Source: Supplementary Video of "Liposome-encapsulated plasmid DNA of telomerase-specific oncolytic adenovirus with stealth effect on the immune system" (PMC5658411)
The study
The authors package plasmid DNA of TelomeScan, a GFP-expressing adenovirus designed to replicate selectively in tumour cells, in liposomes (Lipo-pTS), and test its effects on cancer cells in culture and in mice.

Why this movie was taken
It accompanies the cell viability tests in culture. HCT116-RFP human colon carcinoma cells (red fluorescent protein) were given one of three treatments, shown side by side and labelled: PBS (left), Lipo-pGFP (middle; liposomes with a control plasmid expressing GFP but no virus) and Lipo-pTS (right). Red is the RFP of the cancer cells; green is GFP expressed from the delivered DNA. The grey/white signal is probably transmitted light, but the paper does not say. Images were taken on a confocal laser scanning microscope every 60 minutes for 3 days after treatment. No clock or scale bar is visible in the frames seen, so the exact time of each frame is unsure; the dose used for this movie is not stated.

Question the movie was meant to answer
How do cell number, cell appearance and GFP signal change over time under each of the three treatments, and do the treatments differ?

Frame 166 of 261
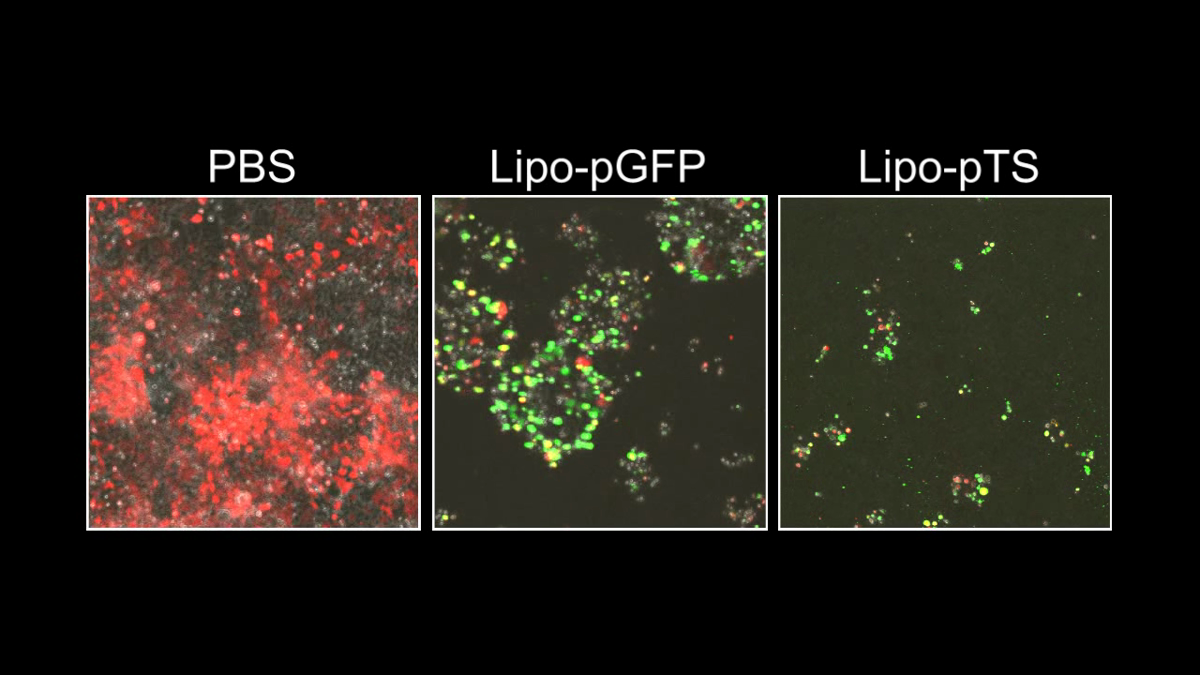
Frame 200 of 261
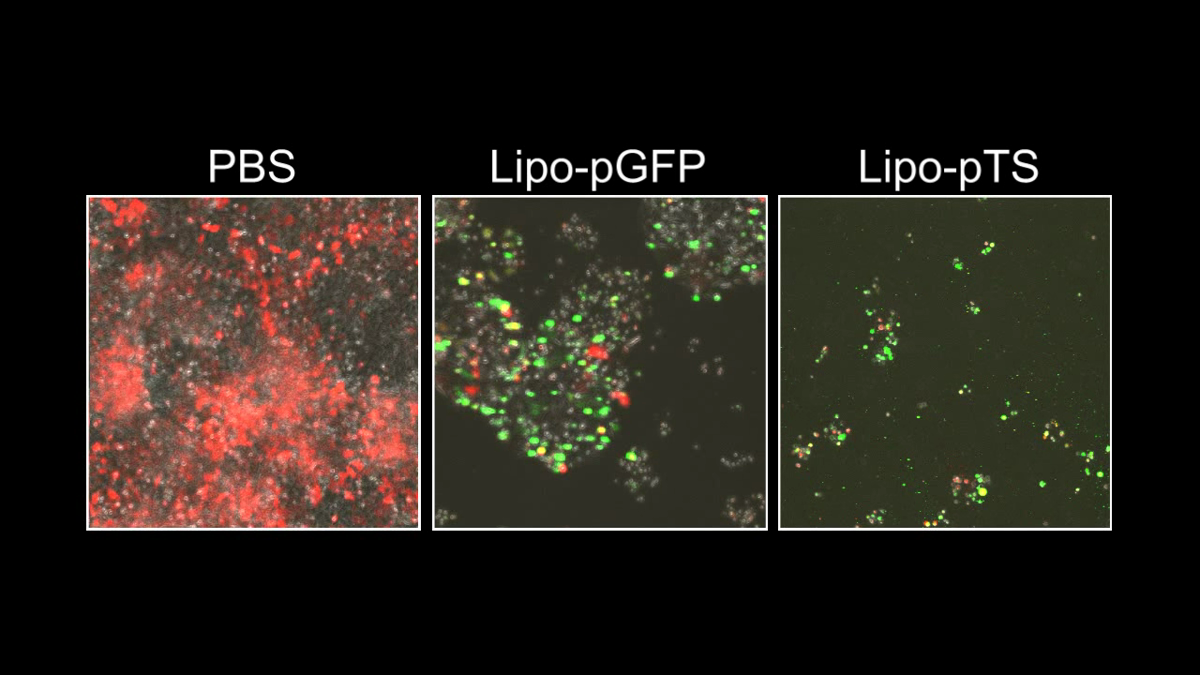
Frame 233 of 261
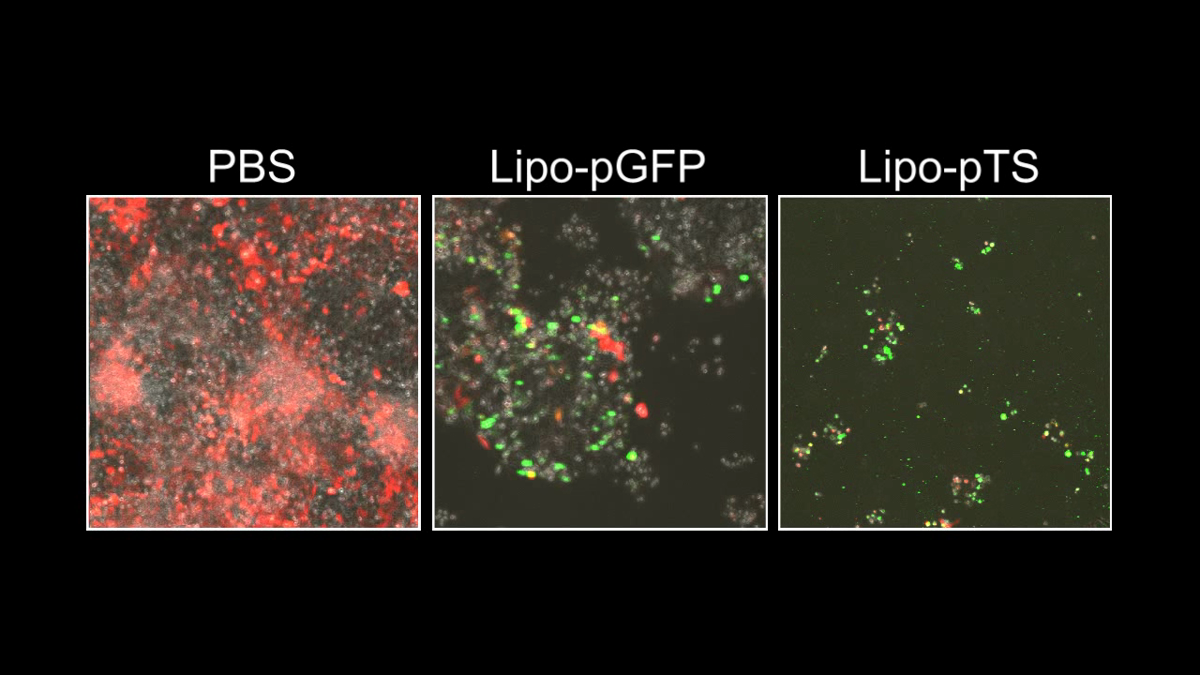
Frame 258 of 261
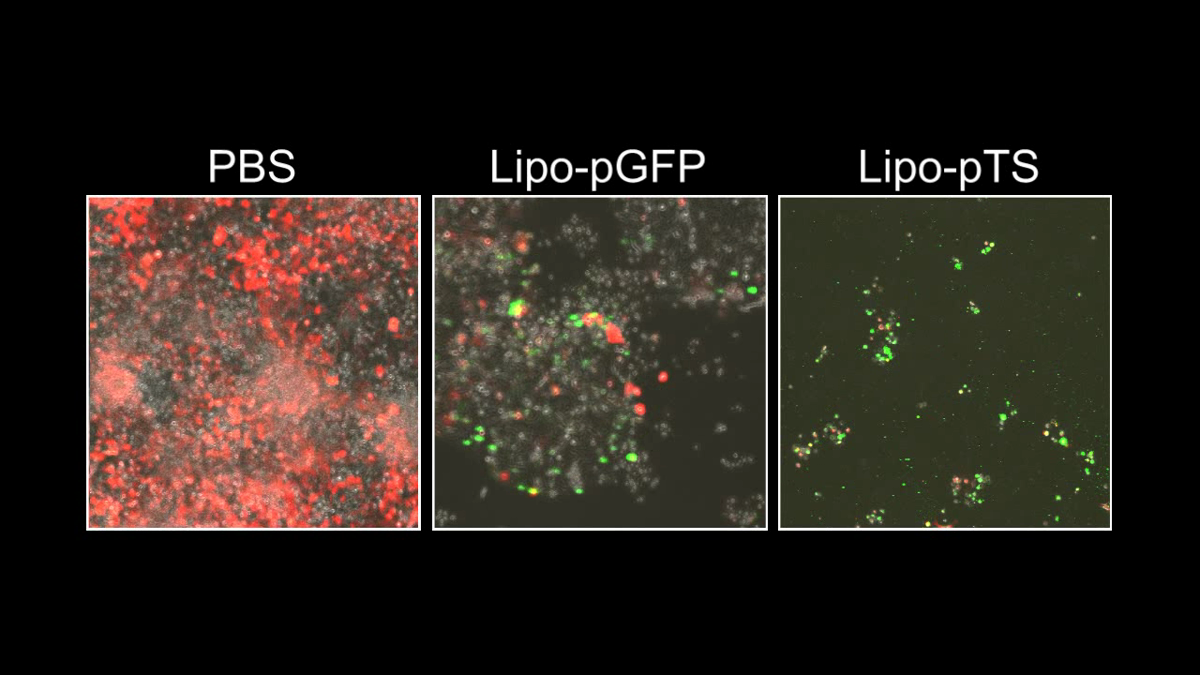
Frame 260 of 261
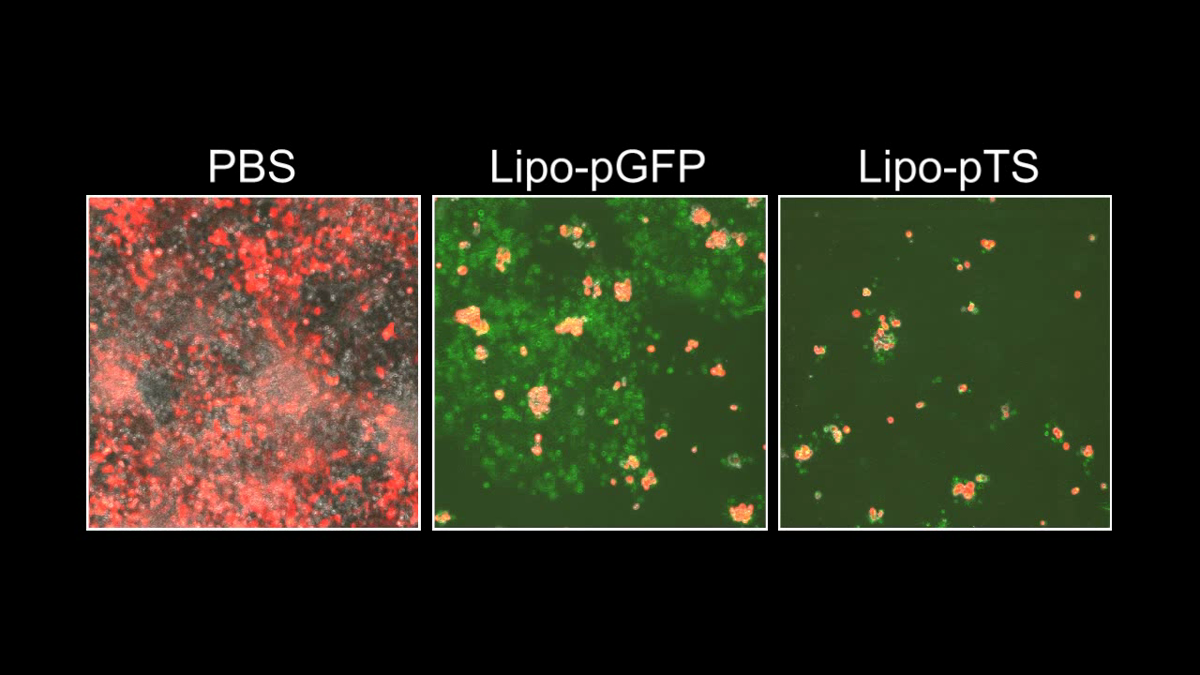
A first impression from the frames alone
Expanding control-plasmid colonies become largely negative for both RFP and GFP. Seen: the colonies start RFP-positive, become GFP-positive, then fill with cells visible mainly by transmitted light. The upper corner colony still extends its margin after about frame 200 although little RFP or GFP remains, while the crowded PBS sheet keeps broad RFP. Established: diluting a non-replicating plasmid explains GFP loss but should not remove constitutive RFP. Inference: transfection may lastingly repress the RFP transgene or general protein synthesis, RFP-low cells may be selected, or the interior cells may be dying while the margin spreads. The first two would make RFP a poor viability readout in the liposome arms; focus or display scaling could also contribute.

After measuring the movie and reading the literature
Spreading colonies show neither red nor green label
In the control-plasmid dish most late colony area shows neither the cells' red label nor the green one, and about two thirds of that unlabelled area is still moving like living cells, so loss of red there is not the same as cell death; the cause is untested.

First, what cannot be tested: there is one field per arm, no viability dye, z-stack, lineage or empty-liposome arm, and founder brightness did not predict growth. The cause therefore stays open.

The observation is real. In the Lipo-pGFP field, signal peaks negative for both labels rise from 4% at frame 2 to 50% at frame 174 and 83% at frame 258, against 18-29% in PBS. The corner colony drops to almost no RFP, yet its margin advances about 30 pixels between frames 149 and 258. The display background is constant and some bright red cells persist.

The double-negative area has two parts. Late, 97 of 144 tiles rearrange like PBS tiles (210 of 245 moving), 37 are static like pTS (50 of 59 static) and 10 are between. Earlier, frames 151-180, most are static: 40 of 66. So the area is first mainly remnant-like and later mainly moving. Movement suggests life but is not a viability assay.

Why is red missing? RFP-low moving cells do not need liposomes: 10 of 11 late RFP-low PBS tiles move, and one such patch goes back to mixed red and grey founders. But such tiles are 11 of 256 in PBS against 157 of 195 in pGFP, so treatment matters too. My reading is mixed turnover: transfected cells stop and fade, and RFP-low, GFP-negative cells occupy the space, as the corner view suggests. This is inference.

Evidence for lasting repression weakened on a matched test. RFP in GFP+ pixels halves while GFP area is steady, yet PBS per-peak RFP falls 39% over frames 20-98 against 50% in pGFP GFP+ peaks. GFP-negative peaks are dimmer in red than GFP-positive ones. Static GFP+ objects lose RFP as well, 15 of 16 in pGFP and 13 of 19 in pTS, so dying or bleaching cells contribute. Repression in descendants is not excluded.

The movie holds about 138 time points, about 5.7 days if hourly (inference), so most of this lies beyond the 72 h panel of Fig 2c. The paper reports very mild growth suppression and measures viability by XTT, so its dose curve is unaffected. HCT116 responses to plasmid DNA, expression burden and reporter silencing are known. What remains is a practical caution: in this field, loss of red is not loss of cells.

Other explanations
1. Lasting RFP repression or expression burden in descendants of transfected cells (about 15% as main cause). For: RFP in GFP+ pixels falls 64 to 30 (frames 40-98) while GFP+ area stays near 10,000 px; RFP-low area is far commoner than in PBS. Against: per-peak RFP falls nearly as much in PBS between frames 20 and 98 (96 to 59, 39%) as in pGFP GFP+ peaks (101 to 51, 50%), so most of the early fall is not specific; arms separate only later (PBS 68, pGFP GFP+ 33 at frame 137), when PBS is thick. Static GFP+ objects also lose RFP (pGFP 15 of 16, pTS 13 of 19), so dilution by division is not required.
2. All double-negatives are dead: right for 37 of 144 late tiles, and for most at frames 151-180 (40 of 66 static); not for the 97 moving tiles. Movement is not a viability assay, and dead cells carried by a live layer could move.
3. Focus, bleaching or display (about 20% as a substantial contributor, 5-10% as main). For: early RFP fall is shared by PBS, static objects fade, no z-stack. Against: constant background; bright red cells in the same field late.
4. Plasmid dilution alone: can explain GFP loss, not RFP loss.
5. Lipid toxicity without DNA: untestable, no empty-liposome arm in the movie.

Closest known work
Nearest opened: PMC12210383 (passages). Plasmid DNA evokes a robust innate response and suppressed transgene expression in HCT116. Same line and treatment type; it concerns delivered transgenes, not a pre-existing label, and is not a colony time-lapse.
PMC7492461 (passages): transient plasmids lower endogenous gene mRNA at 48 h in H1299. Same direction; other cells.
PMC4417590 (passages): epigenetic silencing of integrated CMV-GFP in blood progenitors, no transfection trigger.
PMC7155207 (abstract; opened with only a reference-list passage): cGAS response suppresses transfected genes; HCT116 lacks cGAS per PMC12210383.
PMC11494703 (passages): integrated reporters rise, not fall, on transfection.
PMC8099865 (not opened; abstract): reporter bias in co-transfection.
Left as new: a single-field record that moving HCT116-RFP colony area becomes negative for both labels after control lipofection.

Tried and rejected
Narrowed after a matched test: my earlier claim that RFP falls specifically in GFP+ cells before GFP does. PBS per-peak RFP falls 39% over frames 20-98 against 50% in pGFP GFP+ peaks, and static GFP+ objects fade too. In pTS the GFP+ area also falls (2,417 to 1,800 px, frames 40-98), so it is no clean repeat.
No support: selection of dim founders.
Rejected as sole account: all double-negatives dead (97 of 144 tiles move), with pTS and isolated clumps as static positive controls.
Rejected as sole account: display rescaling.
Frame 1 as raw fluorescence: different rendering, best match frame 258 at 0.67, not used.
Figure-to-frame matching by eye only. Nine searches found no report of stable-label loss after lipofection in HCT116.

